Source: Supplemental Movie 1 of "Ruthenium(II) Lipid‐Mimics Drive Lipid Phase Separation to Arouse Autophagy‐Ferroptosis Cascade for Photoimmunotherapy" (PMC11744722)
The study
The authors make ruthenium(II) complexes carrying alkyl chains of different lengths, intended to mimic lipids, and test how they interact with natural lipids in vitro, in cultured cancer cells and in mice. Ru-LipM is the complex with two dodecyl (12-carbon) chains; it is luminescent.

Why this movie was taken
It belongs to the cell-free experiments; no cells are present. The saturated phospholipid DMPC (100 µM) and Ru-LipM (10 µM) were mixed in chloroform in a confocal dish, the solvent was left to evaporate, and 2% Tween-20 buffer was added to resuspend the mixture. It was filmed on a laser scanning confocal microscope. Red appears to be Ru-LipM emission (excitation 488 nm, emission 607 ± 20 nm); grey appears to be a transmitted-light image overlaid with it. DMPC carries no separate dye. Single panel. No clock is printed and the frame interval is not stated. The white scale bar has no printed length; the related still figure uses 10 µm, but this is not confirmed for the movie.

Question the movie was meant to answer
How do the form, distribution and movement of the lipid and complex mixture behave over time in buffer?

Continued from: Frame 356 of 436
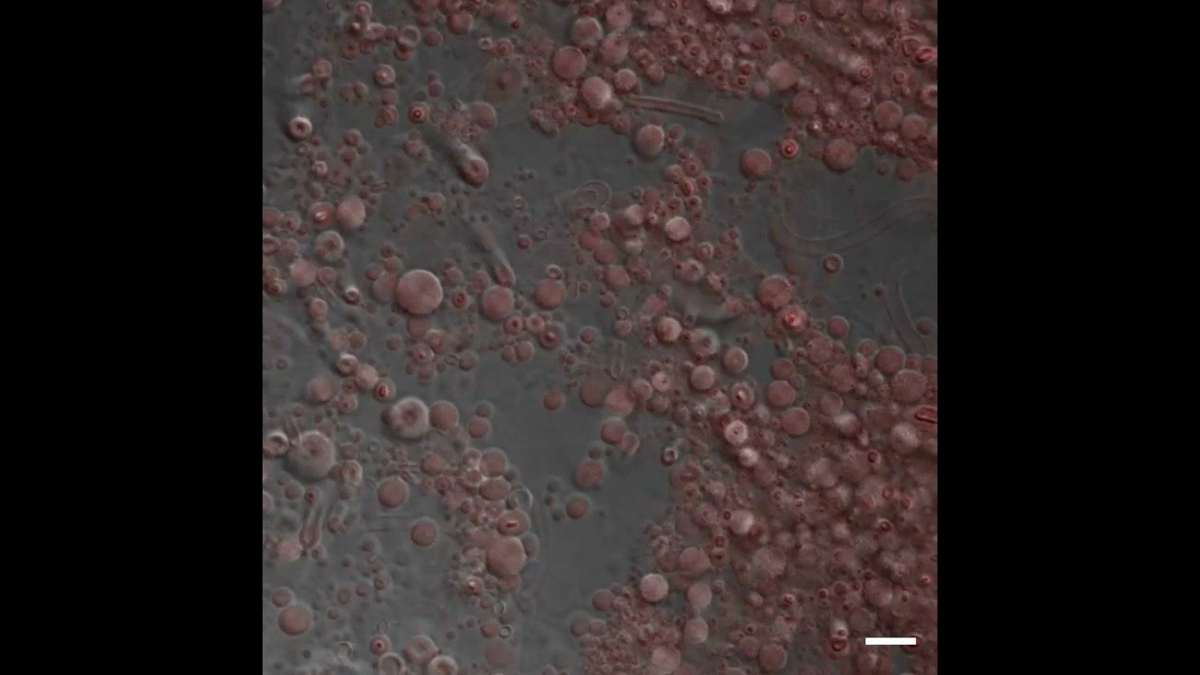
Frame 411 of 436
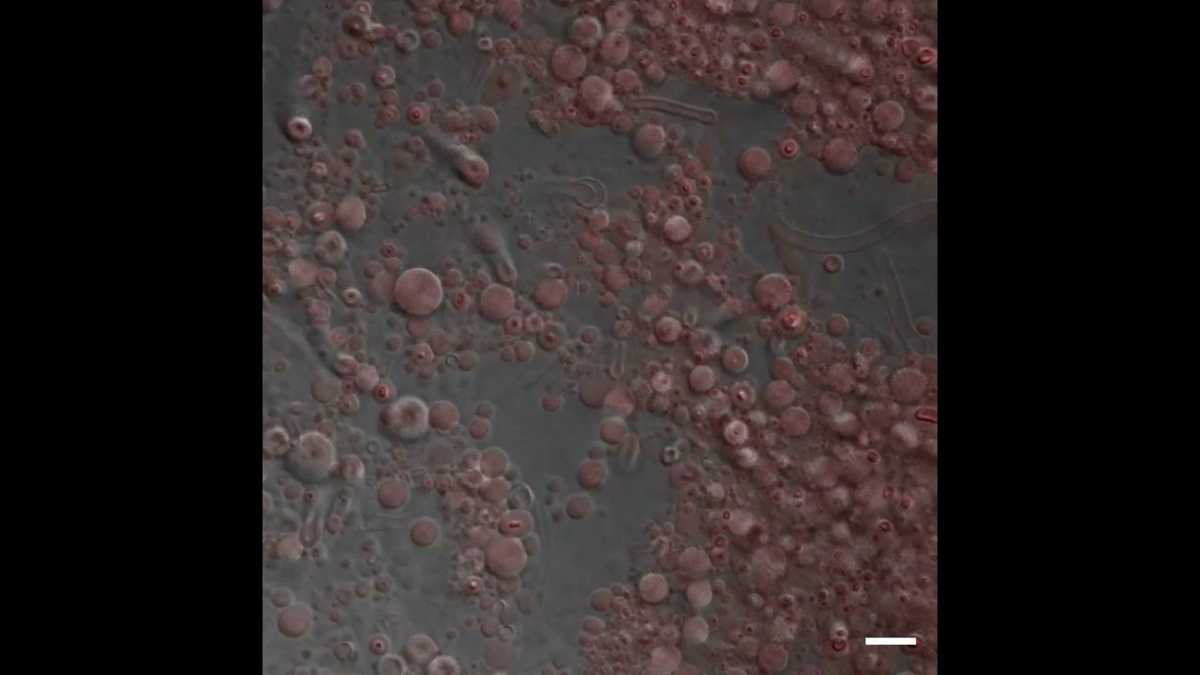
The mixture keeps coarsening slowly while its tubes bend. Most large lipid bodies stay anchored and many widen by roughly another 5 to 10 per cent. In the same period two sizeable bodies at the edge of the thick film, each touching a larger neighbour, dim and then vanish, and one narrows by nearly a fifth first. Shrinking in place fits lipid passing to other bodies, or Tween-20 dissolving it, better than sudden detachment. No neighbour jumps in size, so direct fusion is not shown.

A small Ru-LipM-emitting body at the margin of the central bare patch gradually becomes a weakly emitting hairpin, as if it had been drawn out into a tube or a folded tube had turned on its side. Above that patch the looped thread opens into a longer hook, and the rod beneath the dense film develops a gentle bend. Such bending is expected of soft bilayer tubes, pushed by thermal motion or slight flow. In the last step, the hazy end of a tapered body forms an emitting, rounded head on a stalk, perhaps through lipid pooling there, though it may have moved into focus. Ru-LipM remains with lipid bodies, with no visible build-up in the buffer.

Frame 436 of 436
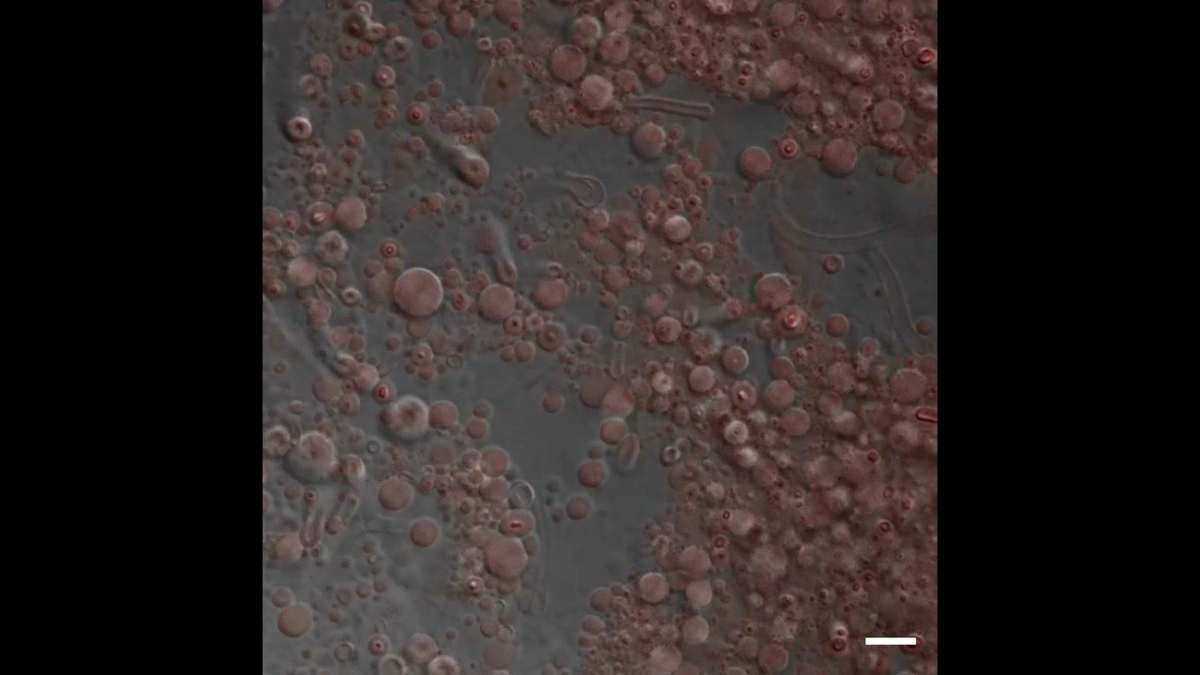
The mixture ends as anchored lipid bodies with restless tubes among them, moving a little at each new image. The rod beneath the dense film straightens progressively as its free end swings, the hook above the central patch changes its curve, and a body beside that patch lengthens from paired lobes into an oval loop. Large bodies keep their places and widen only slightly over so short an interval, so soft bilayer tubes, probably driven by thermal motion or slight flow, account for most of the visible movement left.

The emitting head on the tapered body fades back to haze, so I now think it tilted into focus rather than gathering lipid, as I suggested before.

Ru-LipM still marks bodies and rims without accumulating in the buffer. Overall, the film broke into vesicle-like bodies that became fewer and larger, with tubes between them, and the complex apparently stayed with the lipid. Without a lipid dye or a DMPC-only control, this movie cannot show whether Ru-LipM drives those shapes.

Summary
DMPC and Ru-LipM dried together as a film (frame 1). Once buffer had probably soaked in, the film beaded, first between frames 21 and 39, and was separate round bodies by frame 91. Closing into bodies probably hides hydrophobic edges, while water swells the stacked bilayers. Folds and rings through frames 67–192 suggest multilamellar vesicles. Small bodies kept disappearing: counts in the central bare patch fell from about 60 (frame 30) to 20 (66) and 13 (120). The early Ru-LipM gradient did not last: in two steps (220 and 229), thick film that had looked poor in complex began emitting while the whole field shifted slightly, which suggests refocusing and not transport.

From about frame 241, larger bodies and flexible threads, probably bilayer tubes, dominated. The large bodies kept growing. After frame 282, when the field no longer shifts, most of those followed widened by about a fifth to a quarter, while some others shrank or vanished. Swelling fits, as Tween-20 swells phosphatidylcholine vesicles in other work (PMC9208007), and so does lipid passing from small bodies to large. Each image is held for about nine frames and the true interval is unknown, so I give no rates.

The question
The movie answers partly. Form is clear: continuous film (frame 1) becomes crowded round bodies (91, 166), then fewer, larger bodies with tubes (264, 436). Movement is mostly local: many bodies stay anchored, some vanish, and tubes bend and swing (301–436). Distribution is less certain. Ru-LipM follows bodies, rims and folds without visible build-up in the buffer (229–436), so it probably stays with lipid, but DMPC has no dye and Ru-LipM may emit poorly in water. The early gradient (1–210) cannot be read as composition. Without DMPC-only, Ru-LipM-only and Tween-free controls, the movie cannot show what drives the shapes.

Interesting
1. The mixture coarsens. Large bodies widen as small ones go. One body vanished as its touching partner widened by about a seventh (274), and another narrowed and dimmed before it was lost (382–400). In another movie of the same study, a body shrinks between two neighbours while they, and bodies not touching it, widen. Confidence is high for growth after 282, low for whether fusion, lipid transfer or water uptake drives it. A membrane dye, a volume marker and fast z-stacks would separate these.

2. Wide tubes bend as units but emit little Ru-LipM (356–436), whereas many large bodies emit across their faces. The tubes may have few bilayers, lie outside the confocal plane or exclude the complex; the bodies may be packed with bilayers or be lipid-detergent droplets. Confidence is high for bending, low for exclusion. Ru-to-dye ratios through focus and cryo-electron microscopy would test this.

3. Two bodies lost emission before their transmitted-light discs vanished (265–274, 301–310). Both discs stayed sharp, so rising out of the plane is only one reading; loss of complex before dissolution or transfer is another. Confidence is low, from only two cases. Fast z-stacks, with and without Tween-20, would distinguish them.

